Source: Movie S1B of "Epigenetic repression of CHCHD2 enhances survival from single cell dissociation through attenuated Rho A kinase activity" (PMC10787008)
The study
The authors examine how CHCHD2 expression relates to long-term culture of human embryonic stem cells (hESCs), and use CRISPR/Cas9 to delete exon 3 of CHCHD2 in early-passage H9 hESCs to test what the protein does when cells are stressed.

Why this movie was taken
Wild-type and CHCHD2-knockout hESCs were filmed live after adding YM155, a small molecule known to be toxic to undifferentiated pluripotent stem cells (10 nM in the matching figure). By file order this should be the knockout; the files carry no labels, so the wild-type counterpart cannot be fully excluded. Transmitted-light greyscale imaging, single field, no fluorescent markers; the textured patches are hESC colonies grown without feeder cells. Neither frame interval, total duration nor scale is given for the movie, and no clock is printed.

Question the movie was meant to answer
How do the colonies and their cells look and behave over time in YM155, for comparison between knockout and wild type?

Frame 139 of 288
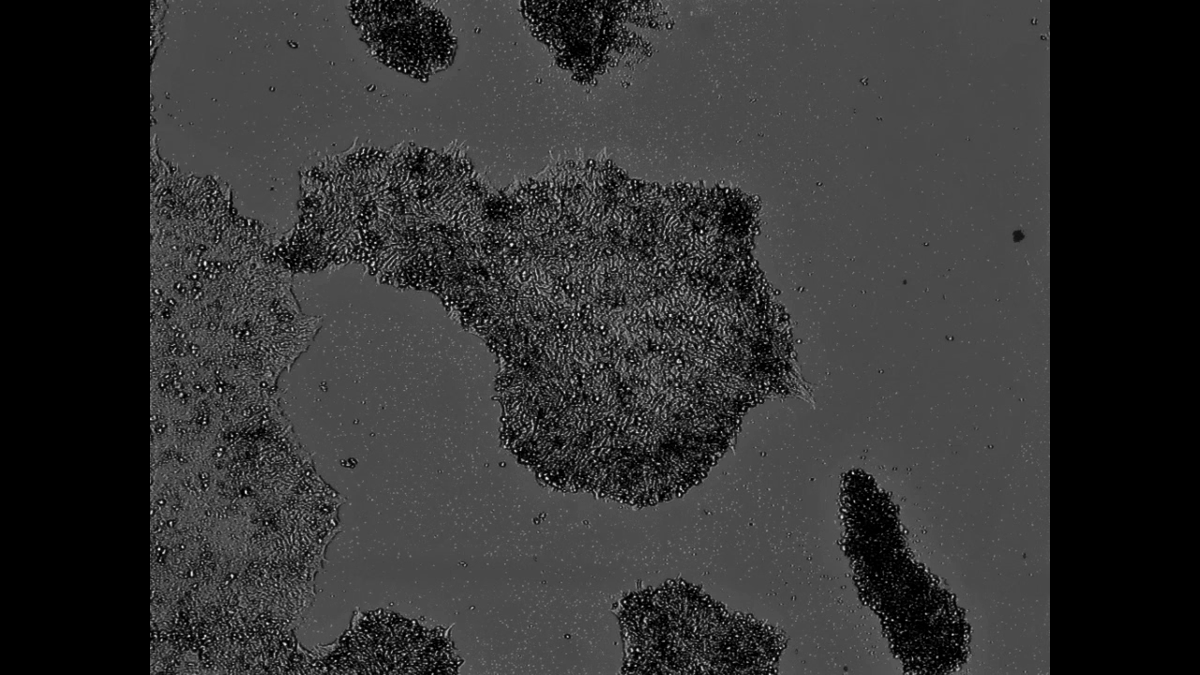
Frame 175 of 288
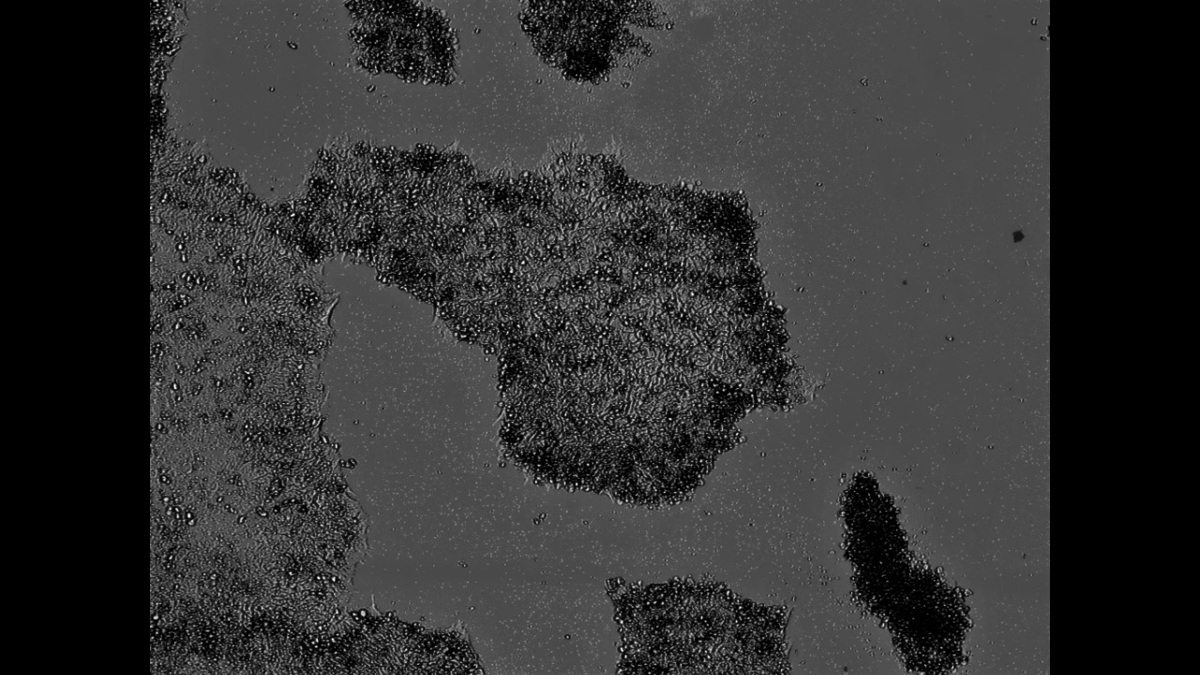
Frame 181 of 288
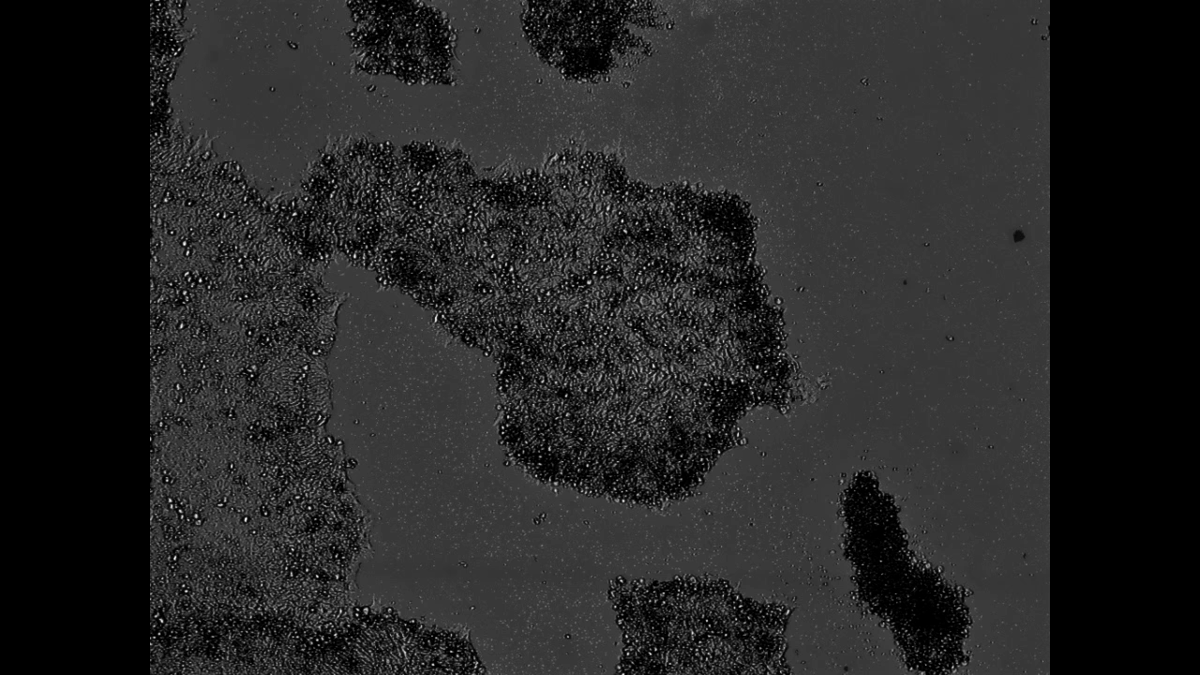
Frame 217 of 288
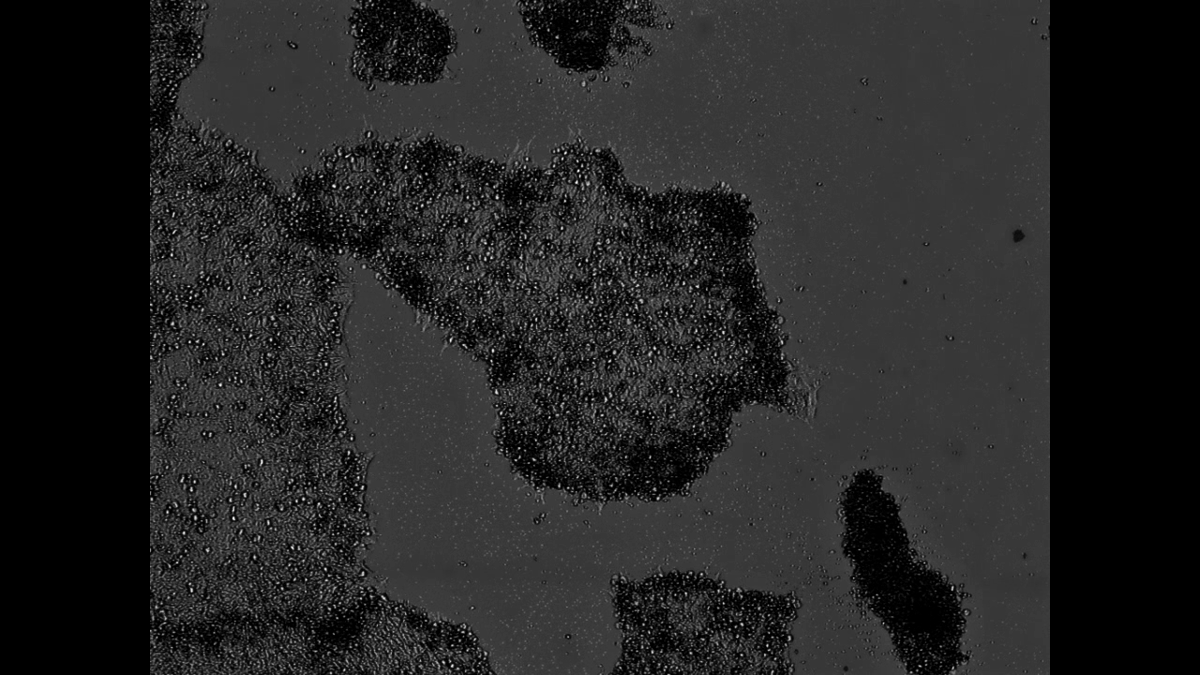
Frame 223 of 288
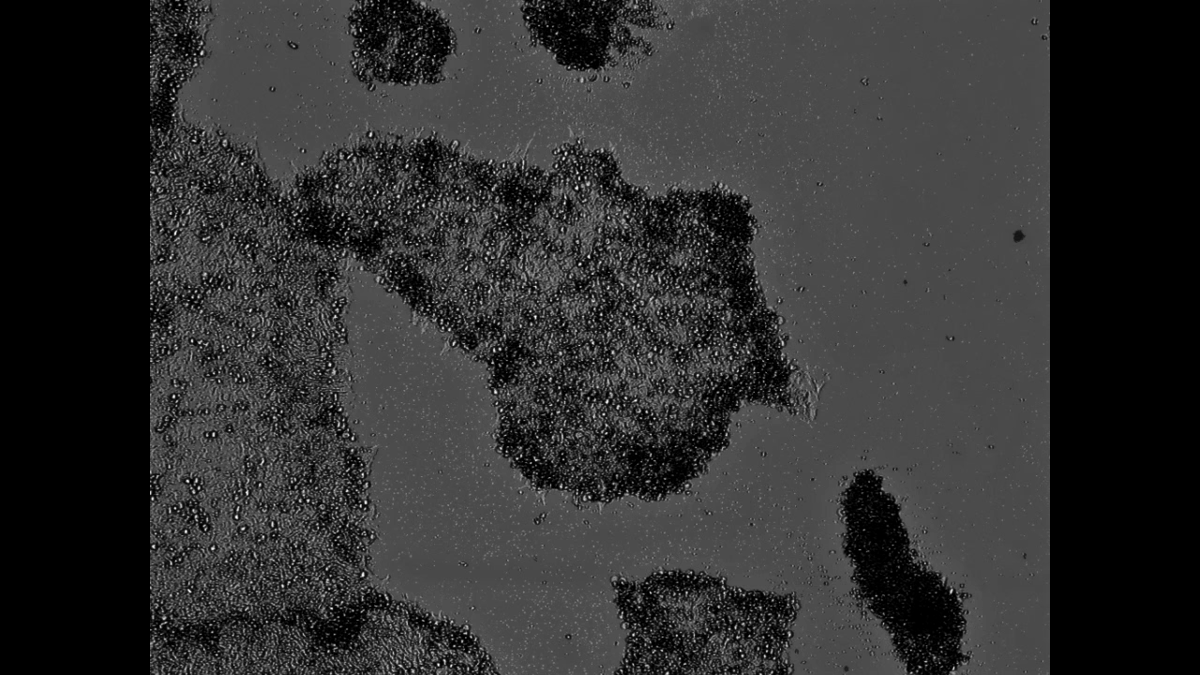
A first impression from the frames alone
After fusion the colony boundary stays distinct and moves into the denser colony. Seen: a fine strand joins the colonies at about frame 115. A dense plug of cells marks the contact by 123-148 and persists to 288. The plug and the gap apex shift steadily toward the bridged colony, while the side colony's flatter texture occupies ground behind them. The two textures do not blend, as a simple merger would predict. Established: in other epithelia, compaction raises p53 and makes cells lose in mechanical competition, and YM155 raises p53 in pluripotent cells. Inference: the flatter sheet may be pushing, compressing or displacing a more stressed sheet of the same genotype. Simpler options are that former rim cells flatten once they become interior, or that the dense colony contracts and pulls the boundary. The notes describe fusion but not a moving interface.

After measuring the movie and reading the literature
Spreading stem-cell colony squeezes its neighbour's tip
At one of two contacts in a film of drug-treated stem cells, a paler, still-spreading colony pushed back and squeezed the tip of a darker neighbour instead of blending with it, while at the other contact the seam crept the opposite way.

What could not be tested comes first. The cells carry no labels, force or death markers, so cause and mechanism are open. The event is seen at 1 of 2 measured seams in this movie and clearly in 0 of 3 other movies. At the second seam the dark ridge moved into the pale colony by 7-39 px, so 'the pale colony wins' is not a rule.

At the neck itself the first reader's observation holds. Two colonies in the CHCHD2-knockout field of Fig. 4A meet at about frame 121; the 48 distinct images are about an hour apart (inferred). Before contact the fronts approach: the side sheet moves right at about 4.5 px per image, the bridged colony's tip left at about 3. After contact the side sheet continues and the tip reverses, moving right at roughly 1-2.4, while the body behind it stays put. The tip is squeezed. Integrated paths move the contact line about 50 px and shorten the segment from x=280 to 400 by some 40-45%. The dark/pale boundary moves similarly at y 240-250, less at y 230. Drift is under 2 px. The gap apex adds little: its late shift is mostly the free edge closing the gap like a zip.

Contraction of the dark colony is a poor fit: its body does not move away from the contact, and its gap-facing, top and bottom edges shift outward, not inward. The right edge could not be measured, and local contraction of the tip remains possible. Flattening in place would move no material, but material moves. Pushing is the best account, inferred from motion alone.

Why this tip yields is not settled. The bridged core's texture freezes while the side sheet keeps rearranging, which suggests a failing colony. But same-genotype sheets displace narrower or less dense partners with no drug (PMC9276766), the side colony runs out of frame, and it advances less at the contact than at its free edge. Killing by compression finds no support: the contact tip's dark fraction rose by 0.15, the gap-facing, bottom and top rims' by 0.17, 0.14 and 0.25, the right rim's by 0.04.

In the wild-type YM155 movie both joined colonies die and no sheet advances. In untreated knockout cells contrast fades soon after merging.

The paper prints the states but does not discuss the collision. In the nearest stem-cell study, variants push back wild type while a wild-type pair holds its boundary (PMC8443275). What is left is one unlabelled case of a known kind.

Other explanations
1) The bridged colony contracts and pulls the boundary. AGAINST: its body does not move away from the contact and its gap-facing, top and bottom edges shift outward by 5-12 px. Local tip contraction after contact is not excluded. About 6%.
2) Rim cells flatten in place. AGAINST: material moves with the texture boundary. About 4% as sole cause.
3) Drift, focus or exposure artefact. AGAINST: drift under 2 px and opposite velocities on the two sides at contact. Below 1%.
4) Size or density mismatch with no role for the drug, as in PMC9276766. FOR: known in homotypic sheets; the mixed outcome at the two seams suits local geometry. The side colony leaves the frame, so width is unknown; crude texture spacing was 5-6 px in both. About 45% for the direction.
5) Cell competition in which compression kills. AGAINST: dark before contact, and non-contact rims darken as much (+0.14 bottom, +0.17 gap-facing, +0.25 top, against +0.15 at contact; right rim only +0.04). No death marker. About 5%.

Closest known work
PMC9276766 (opened), the nearest: same-genotype MDCK sheets collide without mixing; wider or denser ones displace narrower or less dense ones, the boundary moving for 15-20 h. Same: homotypic collision with a moving, unmixed boundary, measured by PIV. Differs: labelled, no drug, replicated.
PMC8443275 (opened): variant hPSCs push back and crowd wild-type hPSCs with caspase activation; the wild-type/wild-type boundary stayed in a similar position over 52 h. Same: hPSC sheets, pushing. Differs: two genotypes, no drug.
PMC4848481 (abstract only): compaction kills scribble-depleted MDCK cells through p53; untested here.
Left as new: only that one such displacement is seen between colonies of one nominal hESC line in YM155.

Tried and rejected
Single-pair PIV was noisy, so correlations were averaged over five pairs. The first apex finder locked onto the wrong empty area and was repeated with bounds. PIV inside colonies of the untreated movies gave too few vectors. Debris tracking in untreated KO was weak. The WT seam was measured at whole-pixel precision. The right-edge retraction test failed. Texture spacing is a poor proxy for cell density. Rejected after test: a general 'pale colony wins' rule, and extra darkening caused by contact. Searches found no print of this exact case.

